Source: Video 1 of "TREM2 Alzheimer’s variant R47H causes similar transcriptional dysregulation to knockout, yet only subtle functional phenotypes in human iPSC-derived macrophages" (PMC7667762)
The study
The authors turn human induced pluripotent stem cells into macrophages (pMac), used as a simple model of human microglia. They compare wild-type cells with cells carrying the Alzheimer's risk variant R47H in the receptor TREM2, or lacking TREM2, in tests including phagocytosis, migration, survival and inflammation.

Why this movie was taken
It illustrates the phagocytosis assay. Only wild-type pMac are filmed, with SH-SY5Y neuroblastoma cells freshly killed by paraformaldehyde fixation as a stand-in for dying neurons; 20,000 of each were put in a well of a 96-well plate. The SH-SY5Ys are labelled with pHrodo iFL Red, an acid-sensitive dye that is brighter at lower pH (red). Blue is probably the live nuclear stain NucBlue, used in this assay, and grey is transmitted light; the caption does not state either. Single panel, 20x objective, one image every 10 min for 3 h (19 frames). No clock or scale bar is printed.

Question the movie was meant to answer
What happens to the labelled dead cells, and to their red signal, over time in the presence of living macrophages?

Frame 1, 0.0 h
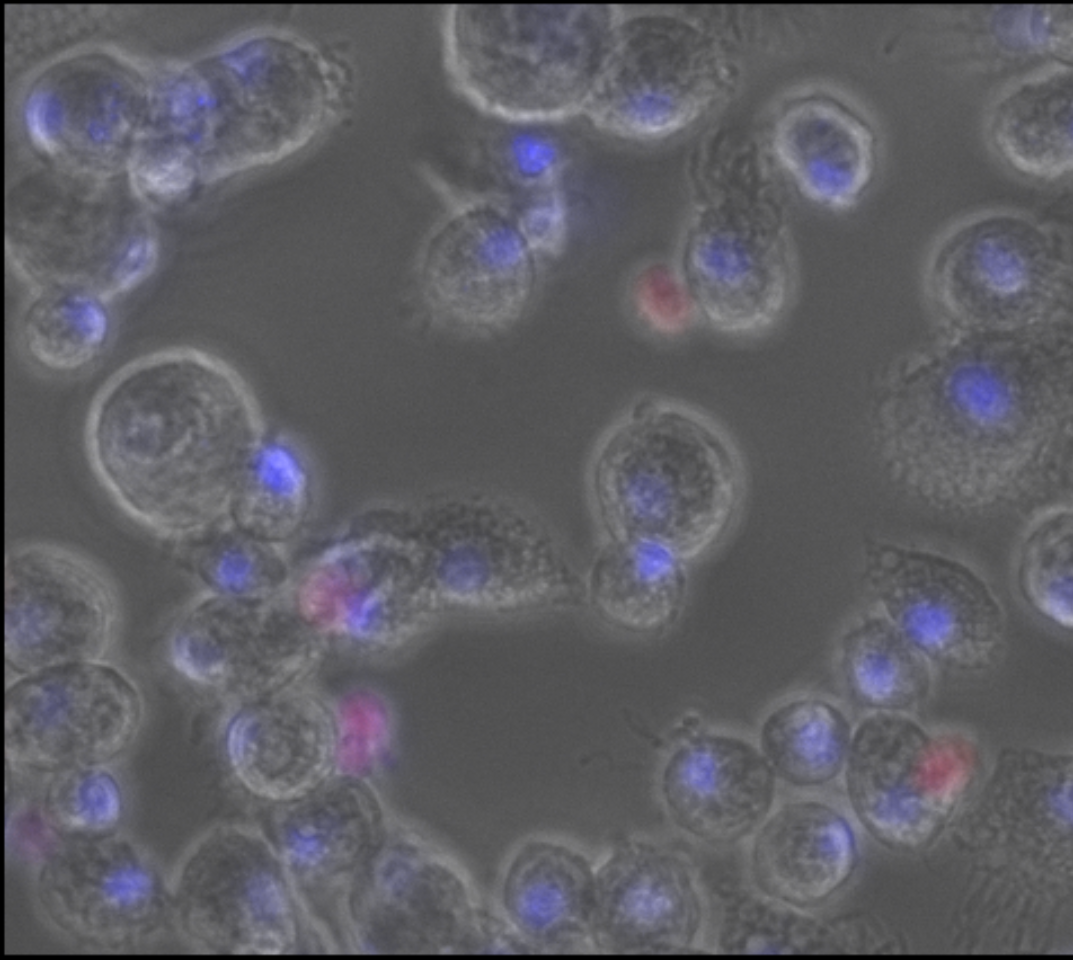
The living macrophages (pMac) are at the start of efferocytosis, the clearance of dead cells, with corpses already within reach but little sign yet of acid digestion. The macrophages are the large, granular, often vacuole-filled cells with stained nuclei; some are rounded, while others spread thin, ruffled margins that could probe for prey. The corpses are the few smaller, pHrodo-labelled SH-SY5Y bodies. They cannot crawl, so any directed movement or deformation should come from the macrophages.

In other work, phagocytes recognise phosphatidylserine and other ligands on dead cells through receptors including TREM2, then wrap actin-driven membrane around them. The sealed phagosome is acidified by the V-ATPase and fuses with lysosomes, whose enzymes break down the corpse. Because pHrodo brightens as pH falls, it reports that later step rather than contact alone.

Here pHrodo is dim and diffuse in the corpses, as expected for dye near neutral pH. Several lie against a macrophage's flank, and two overlap a macrophage, one in the crowded cluster and one in the group across the gap. These two could be bound, partly engulfed or simply lying above the cell, which a single projection cannot settle. Labelled corpses are far fewer than macrophages despite equal plating, probably because many have not yet settled into this field.

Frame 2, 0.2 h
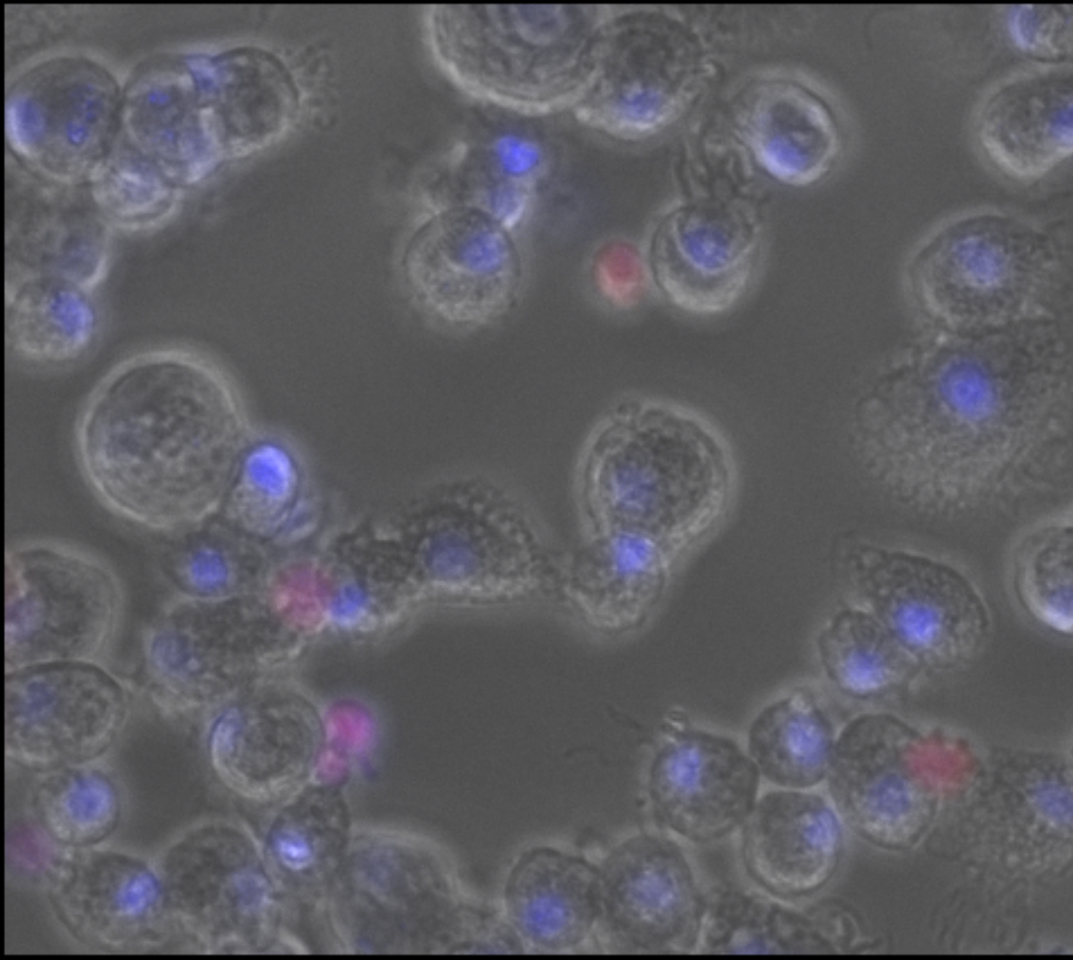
Over these ten minutes the macrophages are probing and handling corpses, but none is clearly engulfed. The isolated corpse has parted slightly from its macrophage, beyond the small shift shared by the whole field, so that contact was loose. The macrophage has rounded up, leaving ruffled membrane toward its neighbour rather than around the corpse, which suggests active actin remodelling without a phagocytic cup here.

The corpse beside the clustered macrophage now resolves into a bright lobe and a second small one. Its total pHrodo is unchanged; only its peak sharpens, by about a tenth. The isolated corpse, free of any cell, gains more at its peak, so settling or focus explains this better than acidification. In the group across the gap, the corpse now sits between its macrophage and a spread neighbour, with a knobbly edge that could reflect membrane pulling. The overlaps noted earlier therefore look more like surface contact than uptake.

Faint pHrodo also appears at a macrophage on the field's edge, perhaps a corpse arriving or already inside.

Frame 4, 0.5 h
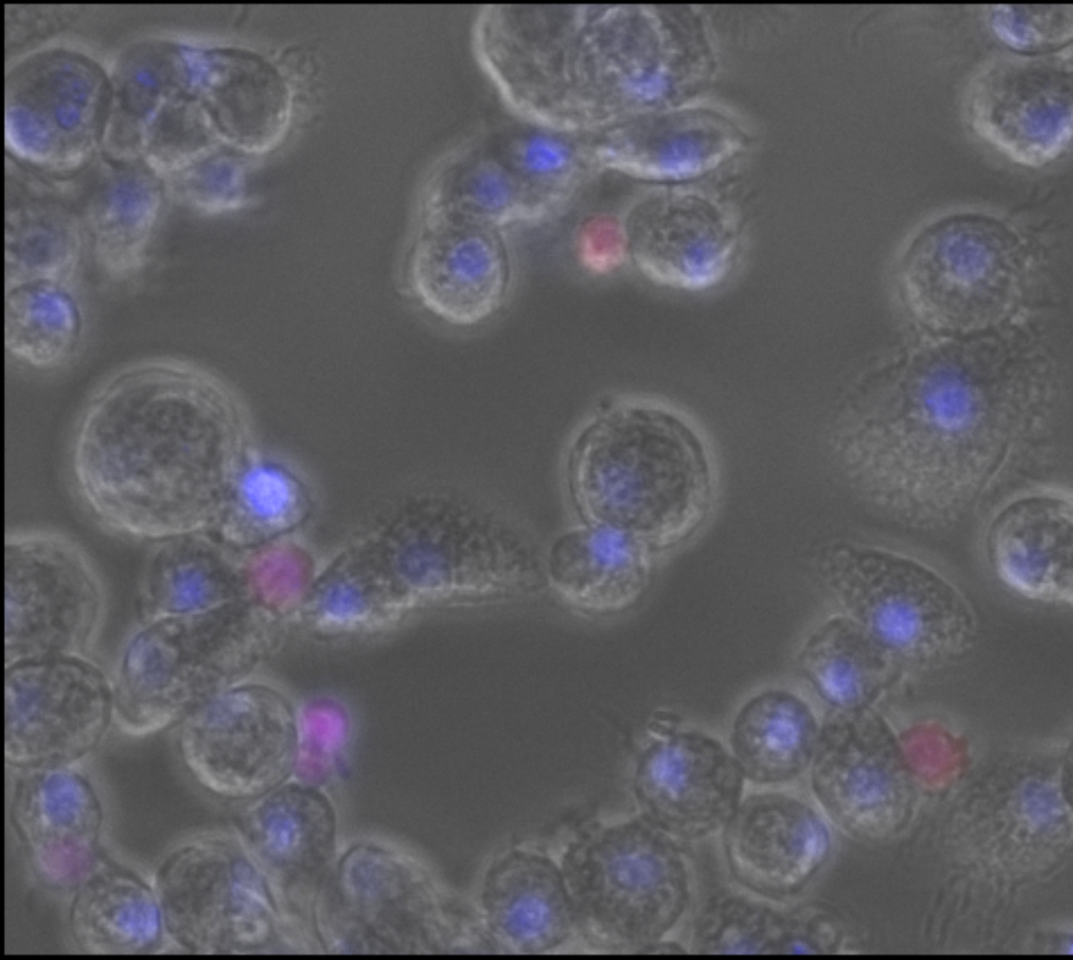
Macrophages are moving and holding corpses, but no corpse is clearly inside one yet. The best sign of capture is a dim corpse that has lain near the field's lower-left edge from the start. Over two successive frames it moved steadily toward a macrophage, against the drift of the field, and it now overlaps that cell's elongated end. The macrophage is probably drawing it in by retracting membrane; its pHrodo stays dim, so any phagosome has not acidified strongly. The separate faint signal at another edge macrophage has disappeared, leaving its nature open.

The isolated corpse is back against its macrophage and shifts with it toward neighbouring cells, so my "loose contact" reading was too strong: a thin tether is plausible. A round macrophage nearby becomes spindle-shaped and travels about one cell width to join the crowd, showing polarised, actin-driven migration, though not toward a corpse.

The two-lobed corpse keeps its place on its macrophage's flank with bright pHrodo, which suggests firm adhesion, yet it remains outside. The knobbly corpse now overlaps its macrophage less, supporting surface contact.

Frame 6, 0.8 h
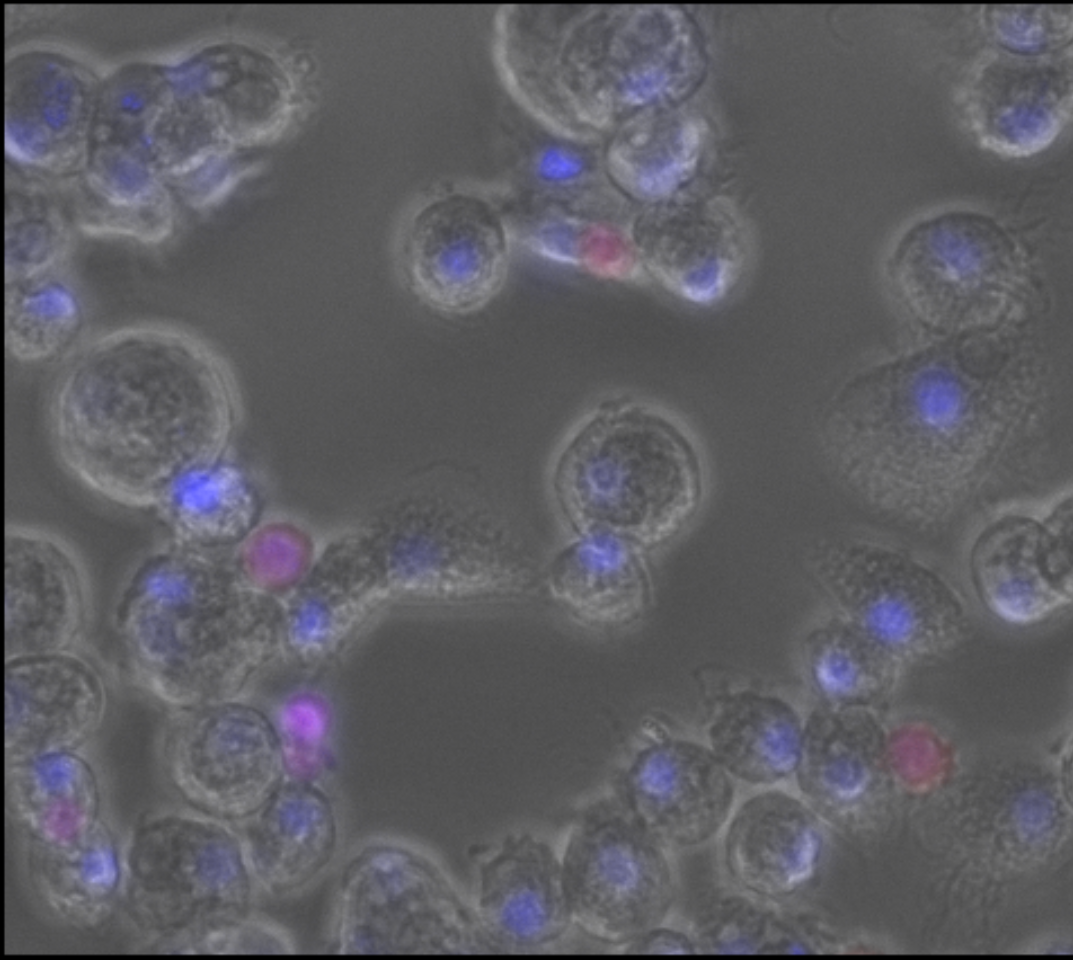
The best candidate for uptake so far is in the macrophage that drew in the corpse near the edge, although engulfment is not shown. The corpse, previously at the cell's elongated tip, now lies within its outline and moves with it. It looks slightly more compact, and its peak pHrodo rises by about half, while remaining among the dimmest corpses. A sealed phagosome beginning to acidify would fit, but so would a corpse carried on top of the cell and coming into focus.

Beside the isolated corpse, a second macrophage leaves its neighbours. It first extends a thin sheet, then its nucleus follows until the elongated body abuts the corpse opposite the original holder. This is migration that ends on a corpse, unlike the earlier example. Leaked attractants could guide it, but random crawling fits too.

The two-lobed corpse remains bright and outside its macrophage, with steady pHrodo but rising nuclear stain, so its colour balance shifts without acidification. The right-hand corpse keeps its knobbly edge without uptake. Elsewhere in the crowd, two macrophages pack into one compact mass, but fusion cannot be concluded.

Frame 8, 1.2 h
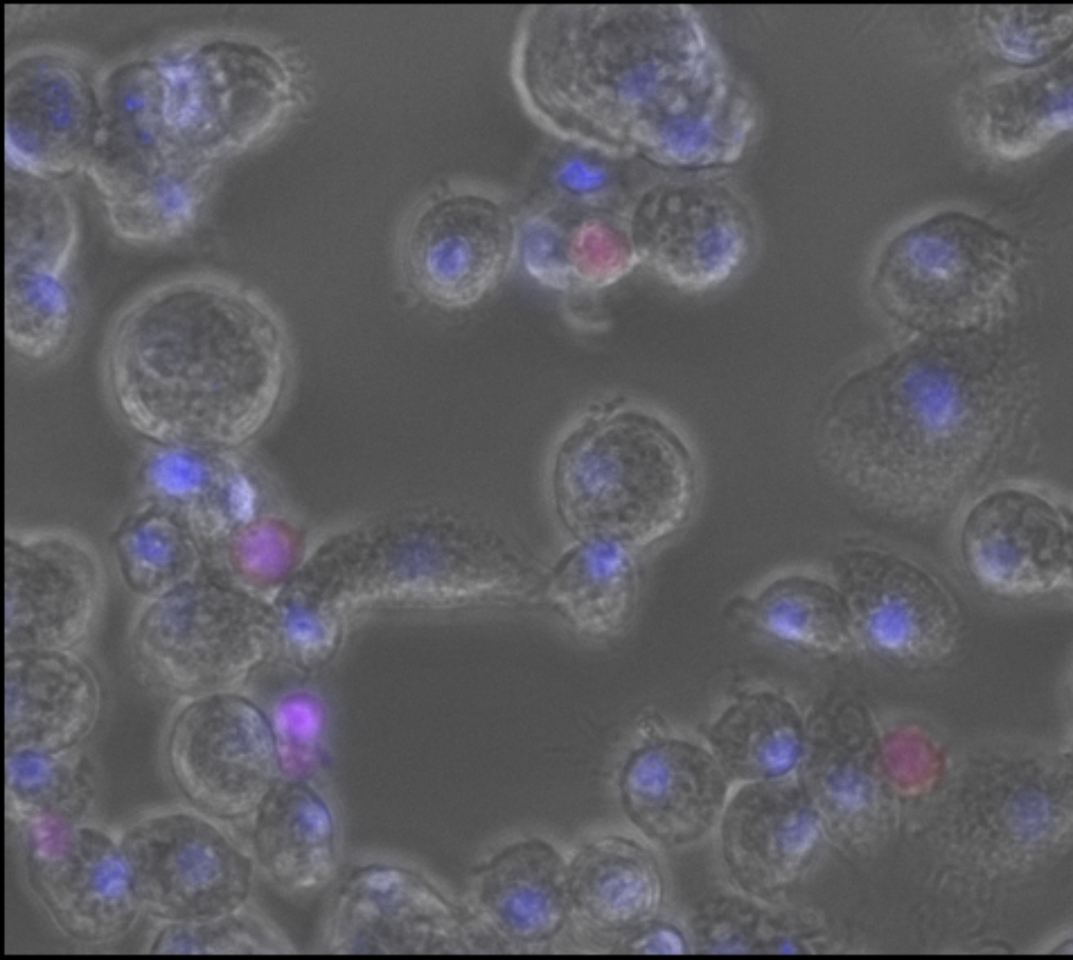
The macrophages are now gripping corpses more actively, but none of the corpses shows stronger acidification. Below the giant macrophage at the top, the flat, elongated cell touching a corpse rounds up against it. Its body and a bright margin now partly surround the corpse, and a small hooked protrusion appears beneath. This looks like an actin-driven phagocytic cup, although the cell could be lying under the corpse. Its pHrodo is not clearly brighter, so sealing or acidification probably has not followed.

The edge macrophage now looks less likely to have engulfed its corpse, which lies farther from the nucleus, at the border with a neighbour, and is still dim. It may have been surface-bound, or may be passing between cells.

At the left-hand corpse, macrophages rearrange while it stays held between them. A small macrophage separates from the compact mass, arguing against fusion there. Another leaves the right-hand group, away from its corpse, so not all migration is prey-directed. The two-lobed and knobbly corpses remain outside their macrophages, without clear pHrodo change.

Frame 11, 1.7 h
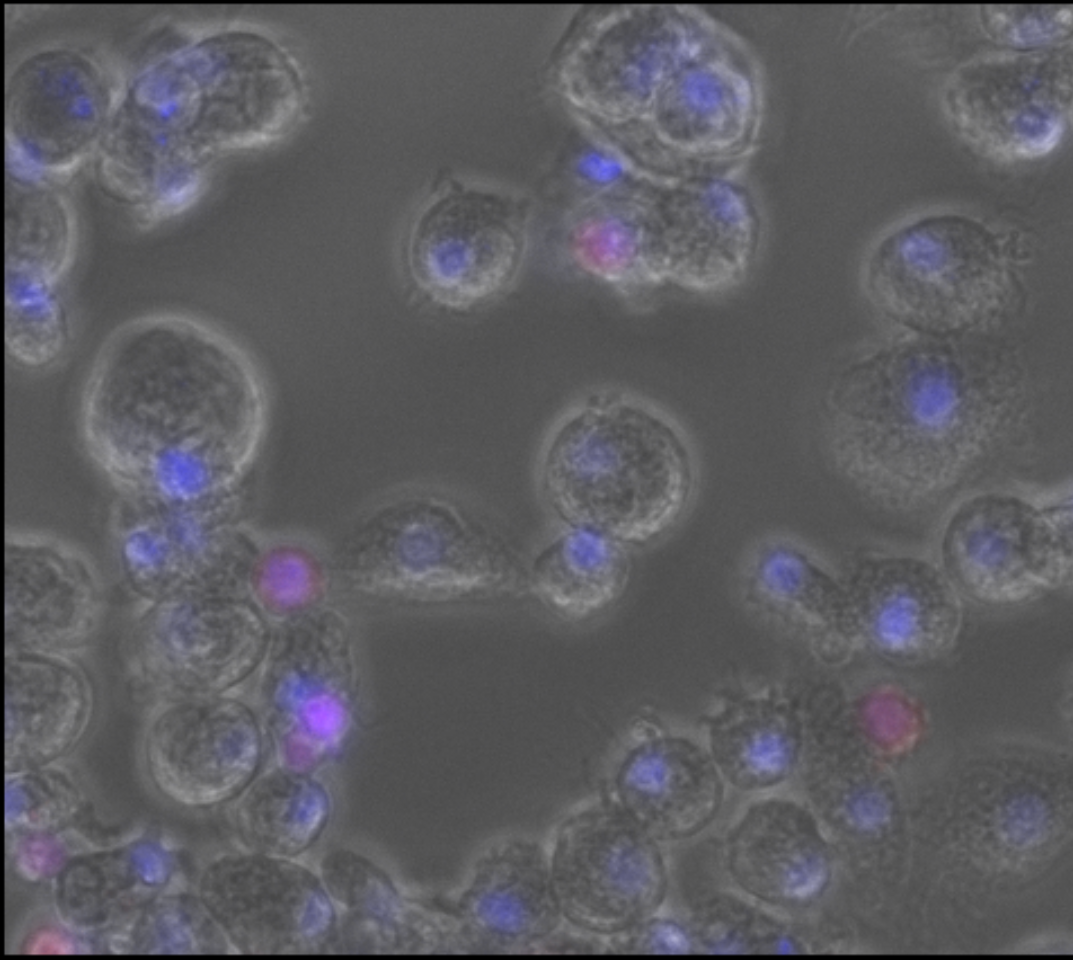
The small macrophage wedged between two corpses changes targets, showing how quickly these cells can redirect. For about twenty minutes it stays near the left-hand corpse, rounding up and detaching from its spindle-shaped neighbour. Within the next ten minutes it travels about one cell width onto the two-lobed corpse, which now overlaps its body beside the nucleus. The bright lobe is displaced outward, so the macrophage is physically engaging it, with no rise in pHrodo yet.

Beneath the giant macrophage, the flat cell's nucleus moves from beside the corpse onto it, while the round holder keeps its own nucleus on the far side. The hooked protrusion disappears. The brighter patch is nuclear stain lying over the corpse; pHrodo does not increase. The flat cell is therefore closely applied to the corpse, perhaps partly wrapping it.

The dim edge corpse separates from its first macrophage, which argues against whole-corpse uptake. A faint pHrodo strand joins the two as they part, then a small speck remains at the macrophage, possibly a nibble. A brighter corpse has entered at the lower edge, without a sharp rise in pHrodo. A nucleated cell now lies within the giant macrophage's outline; overlap, engulfment and fusion all remain possible.

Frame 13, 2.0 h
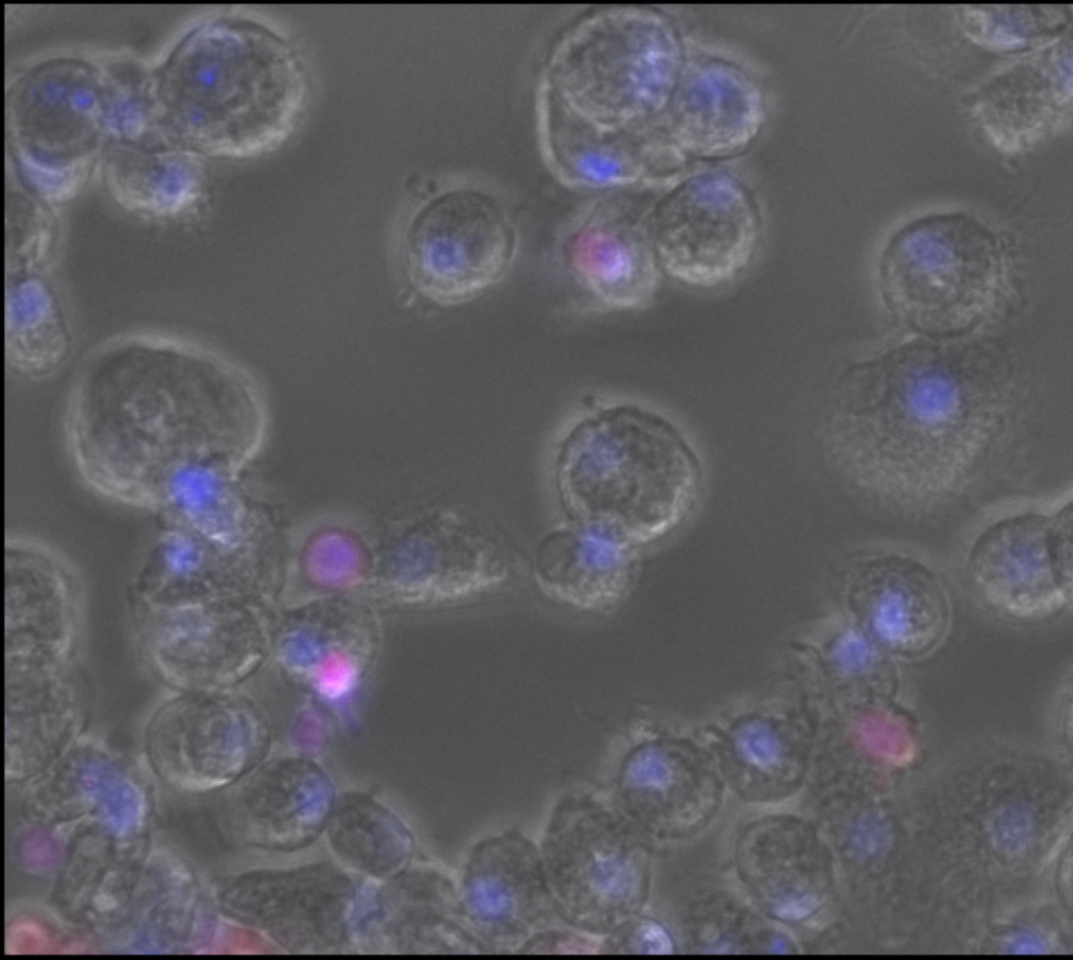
A captured corpse fragment has now acidified, the clearest efferocytosis so far. The small macrophage on the two-lobed corpse rounds up and pulls back, drawing part of the bright lobe within its outline beside the nucleus. At first the lobe's pHrodo is little changed; in the last ten minutes its peak rises at least 1.7-fold and the whole corpse's signal by about a third, while nuclear stain does not rise. Compaction alone would not raise the total. Probably the phagosome sealed and V-ATPase acidified it; phagosomes can reach about pH 5.5 within minutes of engulfment (PMC9184625). The dim lobe and a stained tail stay outside, so uptake is piecemeal.

The left-hand corpse shifts away from the crowd and now rests against the elongated macrophage, unacidified. In the right-hand group, a small macrophage crawls to its corpse, which becomes elongated, perhaps through pulling.

Beneath the giant macrophage, the wrapping cell's nucleus appears beside the corpse, then overlaps it again, as stain overlap predicts. The giant's margin advances over a compact, intensely stained, pHrodo-negative nucleus that had lain outside it; covering or engulfment could follow from this. The nucleated cell at the giant's margin now bulges outward, weakening engulfment or fusion. More labelled corpses appear along the lower edge without a comparable rise.

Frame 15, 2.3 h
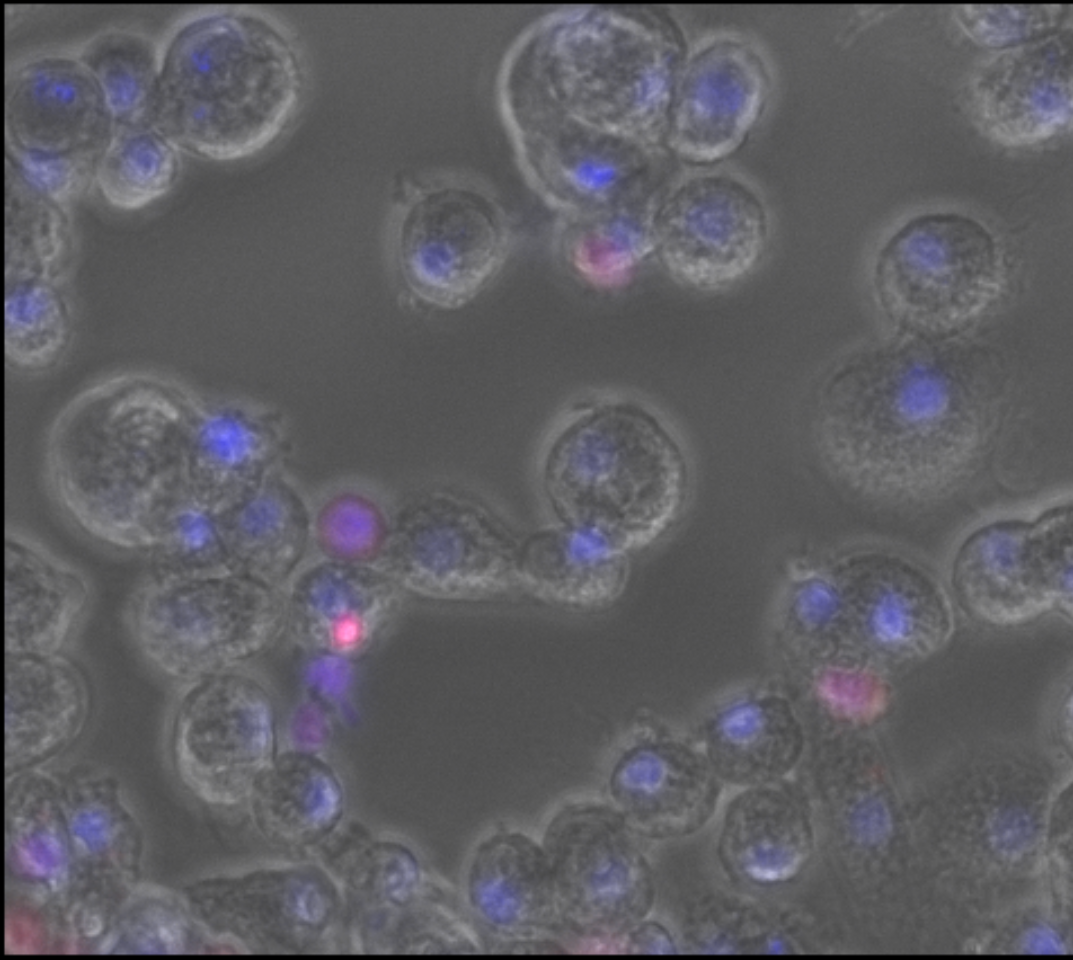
The small macrophage has separated an acidified portion of the bright lobe from the rest of the corpse, strengthening the case for piecemeal efferocytosis. Within ten minutes the pHrodo signal becomes a compact, round body beside its nucleus, probably a phagosome, and stays intense as the cell moves away. The remnant keeps its tail and much nuclear stain, but less pHrodo than the lobe had before. The macrophage has therefore taken much of the dye-labelled material and left stained chromatin; both that transfer and acidification contribute to the contrast between bite and remnant.

In the right-hand group, the small macrophage packs against its larger neighbour and the corpse follows within the last ten minutes, suggesting a tether, though it remains outside. As it leaves, the corpse parts from a faint pHrodo speck that stays in the original holder, probably a smaller bite or shed fragment.

Beneath the giant macrophage, nucleus and corpse separate, again showing that the brighter patch was stain overlap. The compact pHrodo-negative nucleus now lies well inside the giant's outline, so the giant has spread over it or taken it in. At the lower-left edge, a macrophage moves onto the dim corpse; uptake is unproven. The left-hand corpse stays unacidified despite prolonged contact, so contact alone is not enough.

